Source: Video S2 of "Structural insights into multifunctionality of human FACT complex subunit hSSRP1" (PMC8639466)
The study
The authors characterise the separate domains of hSSRP1, a histone chaperone subunit, using purified proteins. One part asks how its HMG domain and the segment just before it (residues 520-545) deal with DNA.

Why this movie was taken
It is a single-molecule fluorescence assay without cells. Biotin-labelled lambda phage DNA (48,502 bp) is held by one end in a flow cell, stretched by buffer flow (50 µl/min) and stained with SYTOX dye, so DNA appears bright on grey. Purified protein is then pumped in and the DNA is watched in real time. By the text, this movie uses the shorter fragment, HMG 546-616, without residues 520-545; the companion movie uses HMG 520-616. The file's caption is only "Video S2", so the fragment is not confirmed by a label. Whether the protein carried GFP, when it enters, the frame interval and the scale are not given. The mouse pointer and coloured spot in the first frame look like screen-recording marks, not sample.

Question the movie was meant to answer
What, if anything, happens to the length and appearance of the stretched DNA molecules over time in the presence of this protein fragment?

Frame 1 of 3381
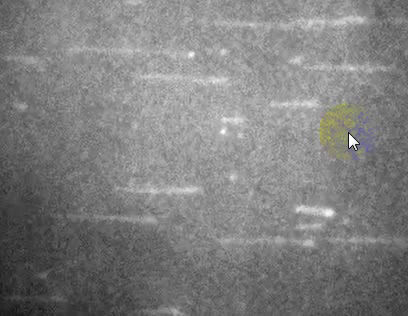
Single lambda DNA molecules are being held out by flow here, each a flexible polymer anchored by one biotinylated end, with drag working against its entropic tendency to coil. Tension is highest at the tether and falls to zero at the free end, so extension reports how the molecule balances drag against recoil. SYTOX reports DNA along each strand; the protein itself cannot be identified.

The experiment asks whether the hSSRP1 HMG domain, probably the 546-616 fragment, changes that balance. HMG boxes in other proteins insert into the minor groove and bend DNA sharply; many bends, or bridges between distant segments, would shorten a tethered molecule and concentrate its dye into a bright spot. Without residues 520-545, binding might be too weak or unable to compact DNA.

At this moment most molecules are extended, lying as parallel lines along the flow axis. Several are brighter toward the same end, as expected if DNA is less stretched at its free end, which would make that end downstream. The short strands are perhaps sheared fragments or molecules partly stuck to the surface, and the puncta may be coiled or adsorbed DNA. They are already present, so they cannot be credited to compaction during this movie; whether protein has arrived is unknown.

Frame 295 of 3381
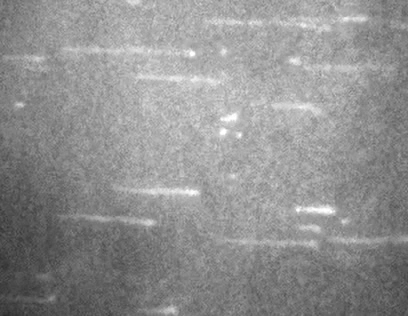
The DNA is still in its balance between drag and recoil: over these frames the tethered molecules flex and jitter, but none shortens progressively. The long strands end the interval about as extended as they began. Their movement is mostly at the ends often brightened by slack DNA, which swing sideways, kink or blur while the opposite ends wander less. That strengthens the earlier reading that these ends are free and downstream, where tension is lowest and thermal motion bends the polymer most easily.

One strand gathers a bright patch near its free end and then loses it again, so this is probably a passing coil or fold rather than protein-held compaction, which should persist and pull the end toward the tether. The puncta stay in place and only flicker, consistent with stuck or coiled DNA. Either protein has not yet arrived, or any binding so far is too sparse or weak to shorten the DNA against this flow; the frames cannot tell which.

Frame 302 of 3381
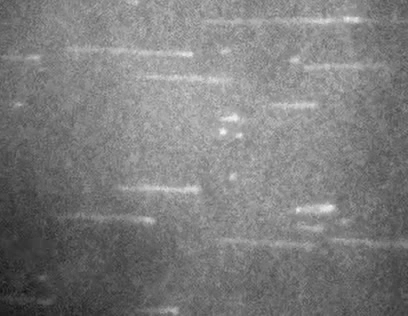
The DNA shows no net response over these few frames: the long molecules keep essentially the same extension, and none draws its free end toward its tether. Thermal motion still reshapes the slack ends quickly. One shorter strand whose free end was bent now lies straight, and the bright spot at the tip of a long strand has spread into a less distinct end, as expected of loose coils that flow and thermal motion can reopen.

The brightest short strand pivots about its upstream end, its downstream part swinging sideways while its length holds. So at least this molecule is not stuck down along its whole length; it is probably a tethered fragment or a molecule that was already partly folded. The slight fading and blurring affect several strands together, so they probably reflect focus or illumination rather than dye or DNA loss. Protein arrival still cannot be judged.

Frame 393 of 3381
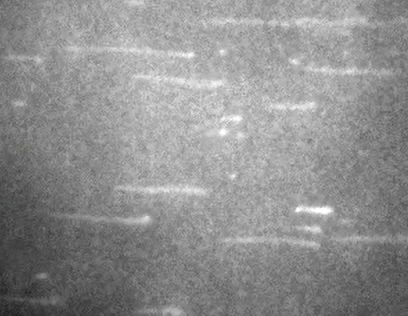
The DNA still shows no compaction: each long molecule's free end fluctuates around a stable extension instead of retreating toward its tether. Two of the strands even end slightly more extended than they began, but the difference is within their ongoing jitter. Free ends keep bending and straightening, and the brightest short strand swings both ways about its upstream end at nearly constant length, so these molecules remain flexible and mobile in the flow.

The uppermost "strand" proves to be at least two overlapping long molecules. Their downstream parts separate sideways midway through the interval, then line up again. The bright patch beside them keeps the same two ends throughout, so it may be a separate short strand anchored there, or overlap, more than a coil at a single tip. Separating and realigning without either long molecule shortening also gives no sign of a lasting bridge between them. Sparse or weak HMG binding would still be invisible, and protein arrival remains unknown.

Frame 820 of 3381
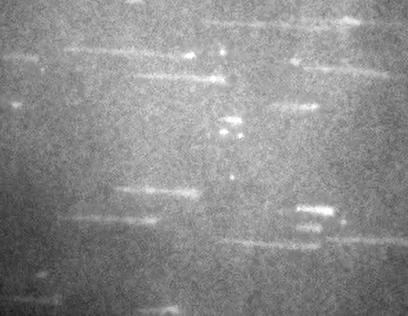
The DNA still holds its flow-stretched steady state with no progressive compaction, now over a much longer stretch of the movie. Free ends move out and back by small amounts: two mid-length strands shorten slightly, re-extend and change again, with no common direction. Drag therefore still outweighs any folding force that bound protein might add. Some free ends look brighter now, but they have not retreated toward their tethers, so they more likely hold loose terminal coils than growing condensates.

The overlapping uppermost molecules separate again and realign, while the bright patch beside them keeps both its upstream and its downstream end. A slack tip should wander as its molecule fluctuates, so this favours a separate short tethered strand lying across the long ones. The farther of the two long molecules continues past it as a faint line to the edge of the view. Lower down, one strand's free end briefly lines up with its downstream neighbour, then a gap reappears, so no lasting bridge forms. Several stationary puncta look sharper, probably from focus. Weak or sparse HMG binding remains possible, and protein arrival is still unknown.

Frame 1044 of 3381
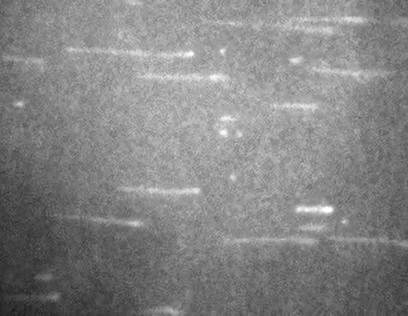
The tethered DNA is still fluctuating around its extended state, and the brief shortenings in this interval mostly undo themselves, which is how an elastic coil behaves when nothing locks its folds. The faint short strand beside the brightest one bunches up, then stretches out again. One mid-length strand draws its free end back and recovers. Its neighbour's free end finishes closer to the tether, but only at the very end and by a similar amount, so this is not yet compaction; sustained retreat would be needed to suggest it.

The uppermost long molecules lie exactly along each other for about 50 frames before frame 1000, and their shared stretch brightens as their dye signals add; they then part and dim, ending clearly apart. Overlap alone can therefore imitate a condensate here, and they are not bridged. The short bright patch at their downstream part keeps its place and length, as a separate short tethered strand would. Several tips have also lost their brightness without losing length, as expected if slack is opening or focus is changing. HMG fragment binding remains undetectable here, whether absent or too weak to fold DNA against flow.

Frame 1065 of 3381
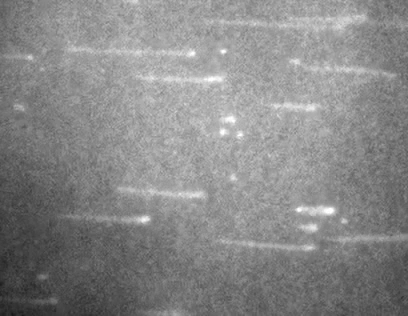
The DNA still behaves as free elastic coils held out by flow, and this interval weakens the one hint of shortening. Both mid-length neighbours finish slightly more extended than they began, so the retreat I left open was probably a fluctuation, not folding locked by protein. The uppermost molecules swing back together without either losing length, and a long strand lower down tilts sideways while its end-to-end span holds.

Two molecules do change the other way. The strand cut off at the upstream edge of the view draws its free end back and gains a bright tip, leaving a punctum behind that it had probably been overlapping. The faint short strand swings, then bunches into a compact bright patch. Bunching fits a loose terminal coil, and this short strand has reopened from it before; only persistence would point to HMG-driven compaction. With neighbours lengthening meanwhile, there is no common response yet, though weak binding remains possible.

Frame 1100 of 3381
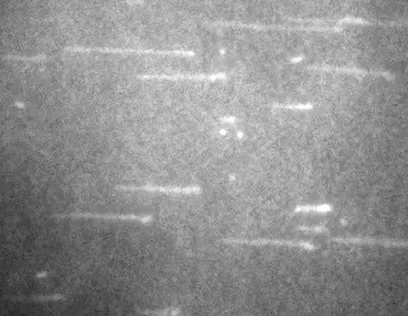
Both shortenings I left open have now reversed, which is what elastic coils do when nothing holds their folds. The strand cut off at the upstream edge relaxes back out early in the interval, loses its bright tip and stays extended. The faint short strand bends sideways, then spreads its compact patch into a longer, dimmer line. A protein-locked condensate should have persisted, so neither retreat now supports HMG-driven compaction.

The remaining DNA keeps its balance with flow. The uppermost molecules line up and part again, ending with two separate free ends, so they are still not stably bridged. The brightest short strand tilts and straightens about its upstream end. The short strand above it finishes slightly shorter and brighter, but only in the last frames and within its usual jitter. If the fragment is present, its binding is too weak, sparse or short-lived to fold DNA against this drag; its arrival still cannot be judged.

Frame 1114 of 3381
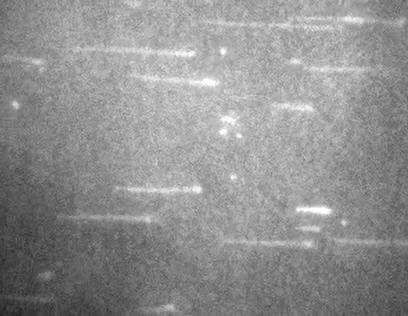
The DNA is still an unlocked elastic coil pulled out by flow, with changes that come and go in individual molecules. The short strand above the brightest one loses its brightness within the first frames and spreads back along its usual length, so its bunching was a fluctuation. One mid-length strand draws in its free end, which brightens, then re-extends fully, as a slack terminal coil would. Its neighbour nearer the top swings sideways and ends with its bright tip slightly closer to the tether, but only late and within its earlier range.

The brightest short strand widens downstream, briefly showing a paler middle, then closes to a narrow line at similar length. This suggests a doubled-back strand or two molecules side by side, which would explain its brightness, though fast sideways motion could also blur it. Since it opens, it is not tightly zipped together. The uppermost molecules remain separate. Nothing here points to HMG-driven compaction, and protein arrival is still unknown.

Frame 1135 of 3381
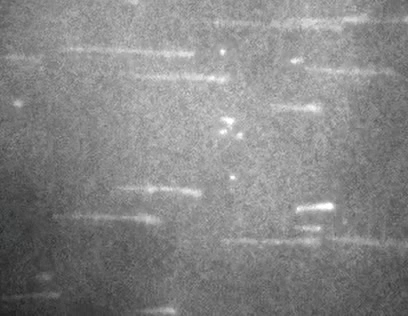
The DNA is recoiling and re-extending under flow, and this interval removes the last shortening I left open. The mid-length strand whose bright tip had moved toward its tether lets that end back out within the first frames, then stays extended as the tip dims. DNA held folded by bound protein should have resisted this, so a loose terminal coil pulled open by drag fits better.

Several other molecules also finish slightly longer, including the short strand above the brightest one and the strand nearest the downstream edge in the upper part of the view. This is the opposite of compaction, but small enough to be thermal jitter or a slight change in flow. The brightest short strand lengthens, partly retracts and tilts without visibly opening again, so whether it is doubled remains unsettled. One small punctum beside it fades nearly from view, through focus or DNA loss. HMG binding, if present, still produces no lasting fold.

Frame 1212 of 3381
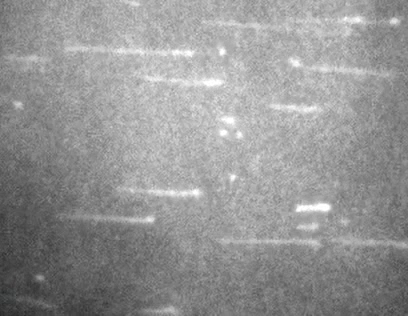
The DNA is still an elastic coil stretched by flow, with folds forming and opening independently in single molecules. The clearest case is the farthest downstream of the uppermost molecules. It had run past the edge of the view, but now its free end draws back into view as a compact bright tip, slips out again, then returns by the end. Shortening and brightening together mark a terminal coil, and its re-extension between the two retreats shows that nothing locked it.

The short strand above the brightest one pulls in its free end and brightens there, then re-extends and dims in the same way. The mid-length strand nearer the top swings sideways and draws in, recovers, then finishes slightly short again. The brightest short strand again widens to show a paler middle before closing, strengthening the idea of a doubled-back or paired molecule that is not zipped together. The punctum beside it reappears, so its earlier fading was probably focus, not DNA loss.

One possible exception is the lower mid-length strand, whose free end retreats slightly early and does not fully recover. That is too small, and too isolated, to indicate HMG-driven compaction.

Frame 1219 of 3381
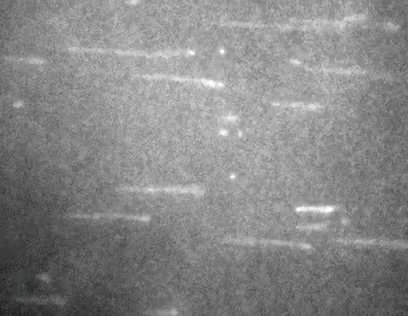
The DNA molecules keep fluctuating independently around their extended state, with lengthening and shortening side by side, as thermal coils do and a shared protein response would not. The brightest short strand and the faint one beneath it both stretch slightly, the latter dimming as its slack opens. Of the two lower mid-length strands, one extends while its compact tip broadens and fades; the other ends slightly shorter. The long strand below the bright pair also pulls in its free end a little, widening the gap to its downstream neighbour.

The uppermost molecules splay apart again. The compact tip of the farthest downstream one loosens into a fainter, wider patch at nearly the same place, so it is a loose coil opening, not a lasting condensate. One strand below them looks shortened, but a faint trace still reaches its old end, so that part probably left focus. Over so few frames, the retreats are within earlier jitter; HMG-driven compaction remains unsupported.

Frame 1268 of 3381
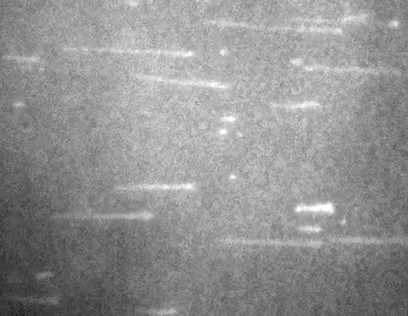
The DNA remains in reversible balance with flow, and two of the retreats left open last time have undone themselves. The long strand below the bright pair pushes its free end back out, retracts partway and re-extends, again nearly closing the gap to its downstream neighbour. The strand below the uppermost molecules is visible along its full length again early on and stays so, consistent with its end having left focus or briefly swung away.

The two lower mid-length strands move in and out independently, the upper one finishing shorter but within the range it covered on the way. The faint short strand beneath the brightest one pulls in early and stays slightly shorter. This is the most lasting retreat here, yet the strand has reopened from tighter bunching before. The brightest short strand thickens downstream at constant length, as a paired or doubled-back molecule could. With no common retreat, HMG-driven compaction remains unsupported.

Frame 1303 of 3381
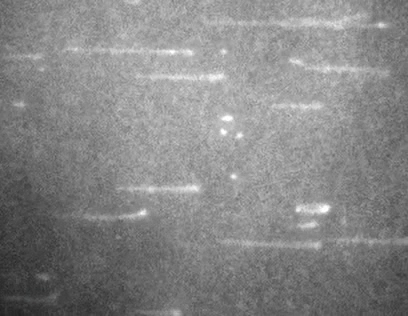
The DNA still fluctuates as separate elastic coils under flow, with no shared retreat. The lower of the two mid-length strands gives the clearest change: its free end holds nearly steady, then in the last frames curls sideways, brightens and draws in slightly. The sideways curl suggests thermal bending where tension is lowest, while its upper neighbour ends slightly longer. The faint short strand re-extends midway before shortening again, so its retreat was not locked either.

The uppermost molecules converge once more. The free end of the farthest downstream one pushes out past the view as a thin line, then draws back as a compact bright tip that shifts further upstream by the end. Its repeated switching between thin line and compact tip again fits slack that coils and is pulled open.

The strand beneath them also draws in slightly, within the range it covered on the way. The brightest short strand opens a paler middle again, so it remains unzipped. HMG-driven compaction is still unsupported.

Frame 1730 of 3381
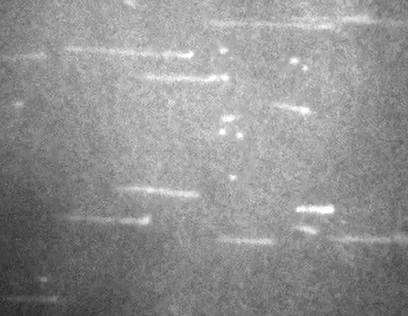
Individual DNA molecules are now breaking or detaching, the first lasting changes here, and they do not look like compaction. The long strand below the bright pair abruptly loses roughly its downstream 40% at about frame 1330, together with a similar share of its SYTOX signal, then stays short. A diffuse streak lies downstream just as it shortens, probably the severed piece being swept away. Folding would have kept the signal in place, so a double-strand break is the better reading. Intercalating dyes often cause such breakage under illumination in other assays (PMC6868158).

The strand beneath the uppermost molecules vanishes between two neighbouring views near frame 1408. One new punctum is left where its upstream end had been, probably its anchored stub; the larger punctum beside it was there before. The strand at the lower edge goes near frame 1640, equally suddenly, and does not return, so it too probably broke or came off, although part of it lay outside the view.

The surviving long molecules mostly hold their extension, and the farthest downstream of the uppermost group still moves its tip in and out of view. One short strand bunches, reopens and bunches again. HMG-driven compaction remains unsupported, and nothing links the losses to protein.

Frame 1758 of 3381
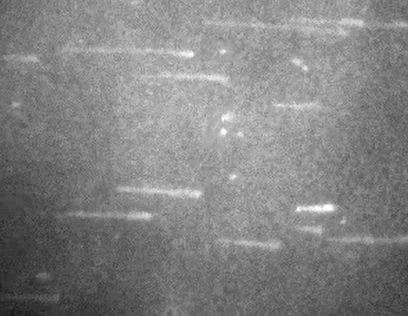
The DNA that survived the recent losses is back in its reversible balance with flow: no further molecule breaks or detaches here, and none compacts. The truncated strand below the bright pair stays short but stretches its new free end slightly downstream without gaining a bright tip, as a severed remainder would, not a folded molecule.

The short strand above the brightest one opens its bunched end early and then lies longer and dimmer, so that fold was again not locked. The farthest downstream of the uppermost molecules briefly draws its bright tip back into view before re-extending, while its neighbours splay apart. A mid-length strand fades and returns at nearly the same length, probably by leaving focus.

The new punctum left where a strand vanished stays at that strand's former upstream end, as an anchored stub should. A short, slanted streak at times seems to join it to the older punctum beside it; this is probably loose DNA of one of the two swinging toward the other. HMG-driven compaction remains unsupported.

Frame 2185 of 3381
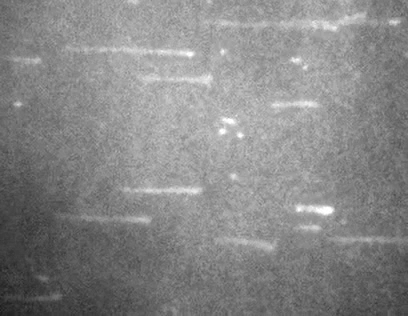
Another DNA molecule is shortened for good here, and the loss of signal points to a break near its free end, not to compaction. The mid-length strand nearer the top first bunches its tip and draws it in, then between about frames 1885 and 1903 its free end settles about a fifth closer to the tether. It still flickers there, with a tip that brightens and dims, but never regains its former reach in this interval.

HMG-driven folding would hold the same DNA in a shorter length, so SYTOX should pile up in what remains. In this strand's earlier, reversible retreats the part nearer the tether did gain signal. Now it gains none, and the whole strand has lost about 17% of its signal, close to its loss in length, while a long neighbour stays steady. A small terminal piece was therefore probably cut off, although no piece is caught leaving.

The other molecules remain open coils. The short strand above the brightest one bunches and reopens twice, and the uppermost molecules merge into a brighter shared line for a while and splay again. The truncated strand keeps its reduced length, and the two puncta near the vanished strand stay fixed. HMG-driven compaction remains unsupported; weak binding remains possible.

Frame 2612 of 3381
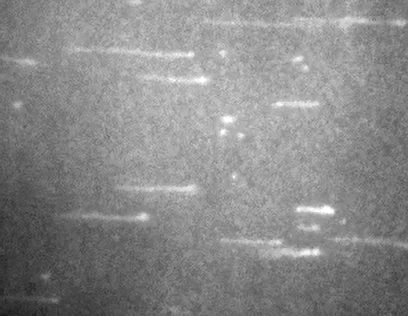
A DNA molecule is carried through the scene here, while those already tethered stay in reversible balance with flow. At the very end a diffuse patch appears upstream of the truncated strand; a few frames later it lies just beneath that strand as a streak, faint upstream and bright at its downstream end. Moving downstream so fast, it is most likely detached DNA swept along by the buffer, not a new tether. It is not the truncated strand folding, since that neighbour keeps its length and shows no lasting bright tip.

The mid-length strand nearer the top, which lost about a fifth of its length earlier, only jitters around that shorter length and never returns to its former reach. Slack at its tip still gathers and opens, so the remainder behaves as a free coil, and the missing part fits DNA that is gone better than DNA held folded. The short strand above the brightest one also bunches and reopens, and the uppermost molecules splay and rejoin. No tethered molecule breaks or becomes newly compacted, so HMG-driven compaction remains unsupported.

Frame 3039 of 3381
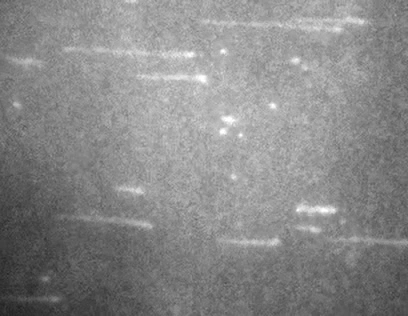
Two more DNA molecules are abruptly cut short, and both are breaks rather than compaction. The upper of the two lower mid-length strands loses nearly 60% of its length near frame 2704, along with a similar share of its SYTOX signal, then stays short beside its unchanged neighbour. The short strand above the brightest one, which had repeatedly bunched and reopened, shrinks near frame 2878 to a small spot at its upstream end. In that moment its separated part is caught as a faint streak drifting downstream, and the next view holds the spot alone. The spot keeps only about 30% of the strand's signal, about what that end held before. This is therefore DNA cut near its tether, not folded into a point. Light-driven damage through the dye remains a probable cause, but the frames do not report it.

The molecule passing beneath the truncated strand is swept out of view within about ten frames, as free DNA would be. The farthest downstream of the uppermost molecules finishes retracted or faded, but only at the end. Other survivors keep their extension, and the brightest strand again opens a paler middle. HMG-driven compaction remains unsupported.

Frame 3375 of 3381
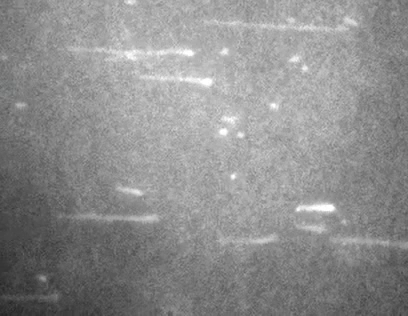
Tethered DNA is still being lost by breakage or detachment, while the surviving molecules show no compaction. The farthest downstream of the uppermost molecules first reaches past the view again, so its late retraction was temporary. Near frame 3214 its whole downstream length goes almost at once, both the stretch alongside its neighbour and the faint line running out of the view. A small spot remains at its upstream end, probably the anchored stub of one long molecule cut near its tether. The short bright strand that had lain across it stays where it was, now plainly separate, and the other long molecule keeps its extension.

Near the end, the strand cut off at the upstream edge disappears except for a faint spot. A bright patch with a faint tail appears just beneath the next long strand downstream as it goes, so this is probably the released DNA being carried past.

The strands shortened earlier do not re-extend, supporting breaks, and the brightest strand keeps its length. The movie therefore ends without a shared, progressive shortening: HMG-driven compaction is unsupported, though weak binding and the protein's arrival remain unresolved.

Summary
Lambda DNA molecules, each held by one end, behave as elastic coils. Flow drag stretches them, entropy and thermal motion pull them back, and their slack free ends fold and reopen. SYTOX reports the DNA; the protein cannot be seen.

From frame 1 to about frame 1327, individual molecules fluctuate independently around a stable extension. Brief shortenings with bright tips reverse, as in the short strand above the brightest one (frames 1100-1212), and molecules lying along each other brighten only while they overlap (about 955-1000).

Lasting changes come later and are mostly abrupt, one molecule at a time. The long strand below the bright pair loses about 40% of its length (near 1330), another is reduced to a stub (near 1408) and a third goes from the lower edge (near 1640). The upper mid-length strand loses about a fifth (near 1890), a lower one nearly 60% (near 2704), and a short strand shrinks to a spot (near 2878). One of the uppermost long molecules (near 3214) and the upstream-edge strand (near 3370) follow. Where it could be measured, signal falls about as much as length, and one severed piece is caught drifting downstream at about 2881. These are losses of DNA, not folding. Other molecules stay extended to the end.

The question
The stretched DNA shows no shared, progressive shortening and gathers into no lasting condensates. Three strands measured at both ends of the movie keep their reach: the free ends of the longest upper strand, the lower mid-length strand and the brightest short strand lie within about a pixel of where they began. The shortened strands in frames 1730 and 3375 lost signal along with length, which fits breakage.

The paper's other movie, Video S1, shows what compaction looks like. There almost every strand draws its free end smoothly back and ends as a bright spot near its upstream end, most of this within about 60 frames (roughly 160-220). Nothing like it happens here, so a comparable response would not have been missed. In other work, the HMGB protein HMO1 compacts single DNA molecules within seconds (PMC4132745).

The movie answers partly. It shows that compaction did not occur, but not that protein was present, when it arrived, or whether it bound weakly. If Video S1 used the longer fragment, as the text implies, the contrast fits a need for residues 520-545, but the fragments are not labelled and the frame intervals are unknown.

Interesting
1. No DNA is lost in the first 1,300 frames, then eight molecules are cut or lost, spread over the remaining 2,000. If losses were equally likely throughout, all eight would fall that late only about 2 times in 100. Nicks may have to accumulate before two lie close enough to break the helix; intercalating dyes often cause breakage under light (PMC6868158). I am confident of the losses, but only moderately of this cause; a nuclease trace arriving with the protein would also start late. Varying illumination, adding an oxygen scavenger and omitting protein would test it.

2. The brightest short strand repeatedly opens a paler middle (by frames 1114, 1212, 1303 and 3039) yet keeps its length. It carries about as much total SYTOX signal as a single long strand in less than a third of the longest strand's length, so it may be one full-length molecule doubled back and anchored at both ends or near its middle. Confidence is moderate, since illumination is uneven and two partial molecules would fit. Restriction digestion and brief flow stops would help.

3. The far end of one uppermost molecule is rarely bright within the view before frame 900 (8-14% of views) but often after 1130 (57-82%) until it breaks. A slight, lasting increase in its terminal coiling could come from weak protein binding, but a small change in flow, dye or focus explains it as well, and other strands do not follow; confidence is low. Labelling the free end with a particle, and comparing with and without labelled protein, would test it.

